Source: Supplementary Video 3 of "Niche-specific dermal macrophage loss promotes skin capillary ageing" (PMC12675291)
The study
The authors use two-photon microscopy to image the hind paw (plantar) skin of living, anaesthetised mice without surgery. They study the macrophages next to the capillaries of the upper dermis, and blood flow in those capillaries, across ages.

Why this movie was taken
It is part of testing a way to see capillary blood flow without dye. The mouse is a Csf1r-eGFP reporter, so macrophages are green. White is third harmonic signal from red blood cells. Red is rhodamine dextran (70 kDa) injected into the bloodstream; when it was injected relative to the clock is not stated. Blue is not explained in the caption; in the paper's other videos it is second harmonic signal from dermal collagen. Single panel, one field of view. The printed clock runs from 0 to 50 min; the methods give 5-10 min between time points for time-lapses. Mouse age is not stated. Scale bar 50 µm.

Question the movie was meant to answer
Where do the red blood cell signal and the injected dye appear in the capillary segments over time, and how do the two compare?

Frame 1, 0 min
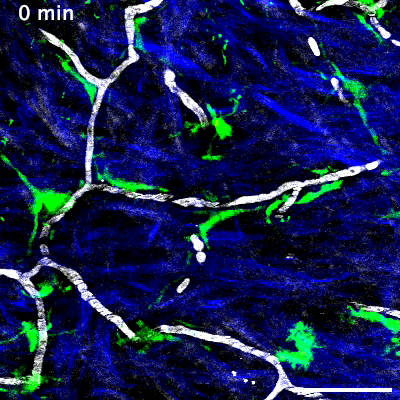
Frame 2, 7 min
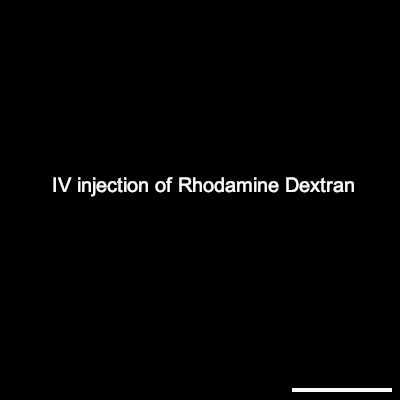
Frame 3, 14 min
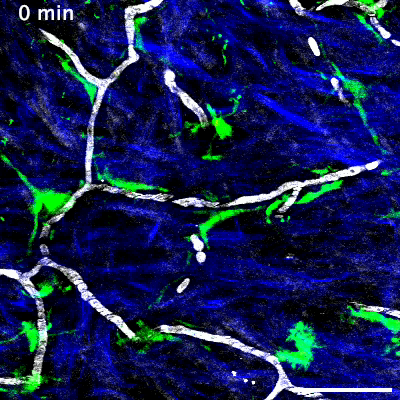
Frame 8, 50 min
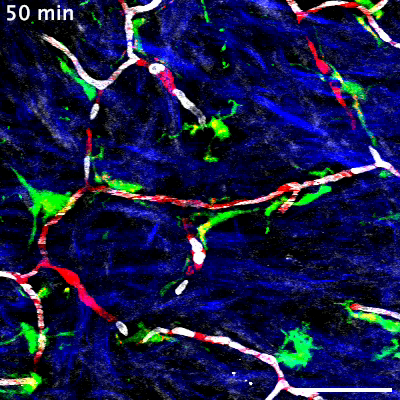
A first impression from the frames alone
The gap beside the lower macrophage shifts along the vessel and changes in width. At 0 min the diagonal's red cell column reaches the macrophage, and the next column begins only beyond it. At 50 min the diagonal ends earlier, in one cell-sized body, while the opposite column has advanced several µm toward the macrophage with a new curved tip. Both edges have therefore moved in the same direction along the vessel axis. Earlier notes record a near closure at 10 min by a dextran-filled lumen and reopening from 20 min. A fixed anatomical break would not behave this way. Inference: an unlabelled plug (for example a leukocyte or platelet mass), local collapse or contraction of the lumen, or a vessel moving in depth. The macrophage stays put and could be responding to the unstable site rather than causing it.

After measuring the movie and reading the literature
One blood cell parks in a capillary
The shifting gap beside the macrophage is mostly a stretch of capillary that red cells do not fill, and on its left side one cell-sized body sits in the same place in all four images from 20 to 50 minutes, which looks like an ordinary stalled capillary.

What cannot be tested comes first: this movie has no wall label, no depth stack and 10 min between images, so it cannot show whether the vessel closed, what plugged it, or whether flow was nil. The claim rests on one site.

White marks red cells, not vessel walls, so a white column ends where the cells end. The two edges of the gap do change, but not together. The diagonal's end lies at 58.5 and 59.5 µm at 0 and 10 min, then at 54.5-55.0 µm from 20 to 50 min. The opposite column had already advanced from 17.8 to 8.8 µm by 10 min and later wanders. Frames 1 and 3 are identical, so the earlier state is one image. Drift is small, and collagen beside the gap matches frame 1 at 0.97-0.99.

Dextran argues against a fixed break. At 10 min dye is continuous across the gap in projection (31 of 31 points), as in the printed panel. On the right, the white-free stretch still holds dye to 40 min. Video 5 supports the principle: in 6 of 6 segments the labelled wall is similar where red cells are absent and present (ratio 0.89-1.10). In the main movie one vertical segment, with no green within about 3.8 µm at the points measured, also forms gaps up to 18 µm.

On the left, a full column is replaced by dye with one body at the end, in the same place in 4 of 4 frames (centroid spread under 0.7 µm). I read this as a stalled branch with a parked red cell. Against certainty: 6.2% of other white windows are equally stable by correlation, and the body, about 9 x 4 µm, is longer than a free mouse red cell. Dye just behind it fades from 227 to 110 while upstream dye stays near saturation, which suits stagnant plasma but not only that. The few µm beyond lose dye after 10 min; local closure, an unlabelled plug and loss of dye supply all remain open.

The caption already says some segments show obstructed red cell and dextran flow, and the paper counts stalled segments. Stationary red cells are a known form of capillary stall in brain (PMC10495839). What is left is the time course of one gap. The first reader was right that the gap is not fixed; plug, contraction and any role of the macrophage are untested.

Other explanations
(1) Local closure or narrowing of the few µm beyond the body (about 12%; could also be the cause of the stall). For: both signals fade there after 10 min. Against: no wall label; loss of dye supply or display threshold gives the same picture.
(2) Unlabelled leukocyte or platelet plug (about 8%). For: dark stretch; the visible body is larger than a free red cell and its identity is inferred. Against: the body is THG-bright like red cells; no new green body, macrophage pattern correlation 0.93-0.98. Platelets are untested.
(3) Vessel or focus moving in depth (about 5%). For: no z data. Against: collagen beside the gap matches frame 1 at 0.97-0.99. A lower collagen value (0.57-0.78) in the left window went the other way; that window includes capillary signal, which probably explains it (inference).
(4) Fixed anatomical break: disfavoured by continuous dye at 10 min, short of a 3D proof.
(5) Macrophage causes or answers the gap: untested. One segment without touching green also forms gaps, so a macrophage is not needed for a gap; that says nothing on this site's cause.

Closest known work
PMC12675291 (source, opened): same field; reports obstructed red-cell and dextran flow in some segments. Left as new: only the time course at this one gap.
PMC10495839 (opened, passages): stationary red-cell shadows define stalls in mouse brain capillaries, most under 8 s. Same kind of event; differs in organ, in sampling and in duration (here apparent stasis over 30 min at 10-min sampling).
PMC4059650 (opened, passages): THG of red cells with dextran showing THG-free space is lumen. Same logic; larger vessels, no stall.
PMC13320711 (opened, passages): skin capillary calcium and flow; no such event in the passages read.
PMC8962364, PMC11537984 (not opened, abstract openings only): leukocyte stalling after pericyte loss, pericyte constriction; bear on rivals.
PMC6501506 (could not be opened).

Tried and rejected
Tissue drift (frames 4-7 within 0.6 px). Focus change (nearby collagen stable). Both edges moving together (they moved at different times). Reopening continuing after 20 min (left edge fixed). Correlation as proof of stasis: rejected, because 6.2% of other white windows are as stable and a box over the apparently flowing lower-right segment also scored 0.82-0.89. My earlier statement that the vertical segment had no macrophage was narrowed: nearest green is 3.8-11.8 µm away in projection at the points measured, and macrophages lie near its ends, so the paper's scoring could differ. Lumen-width trends not pressed because of saturation and threshold.

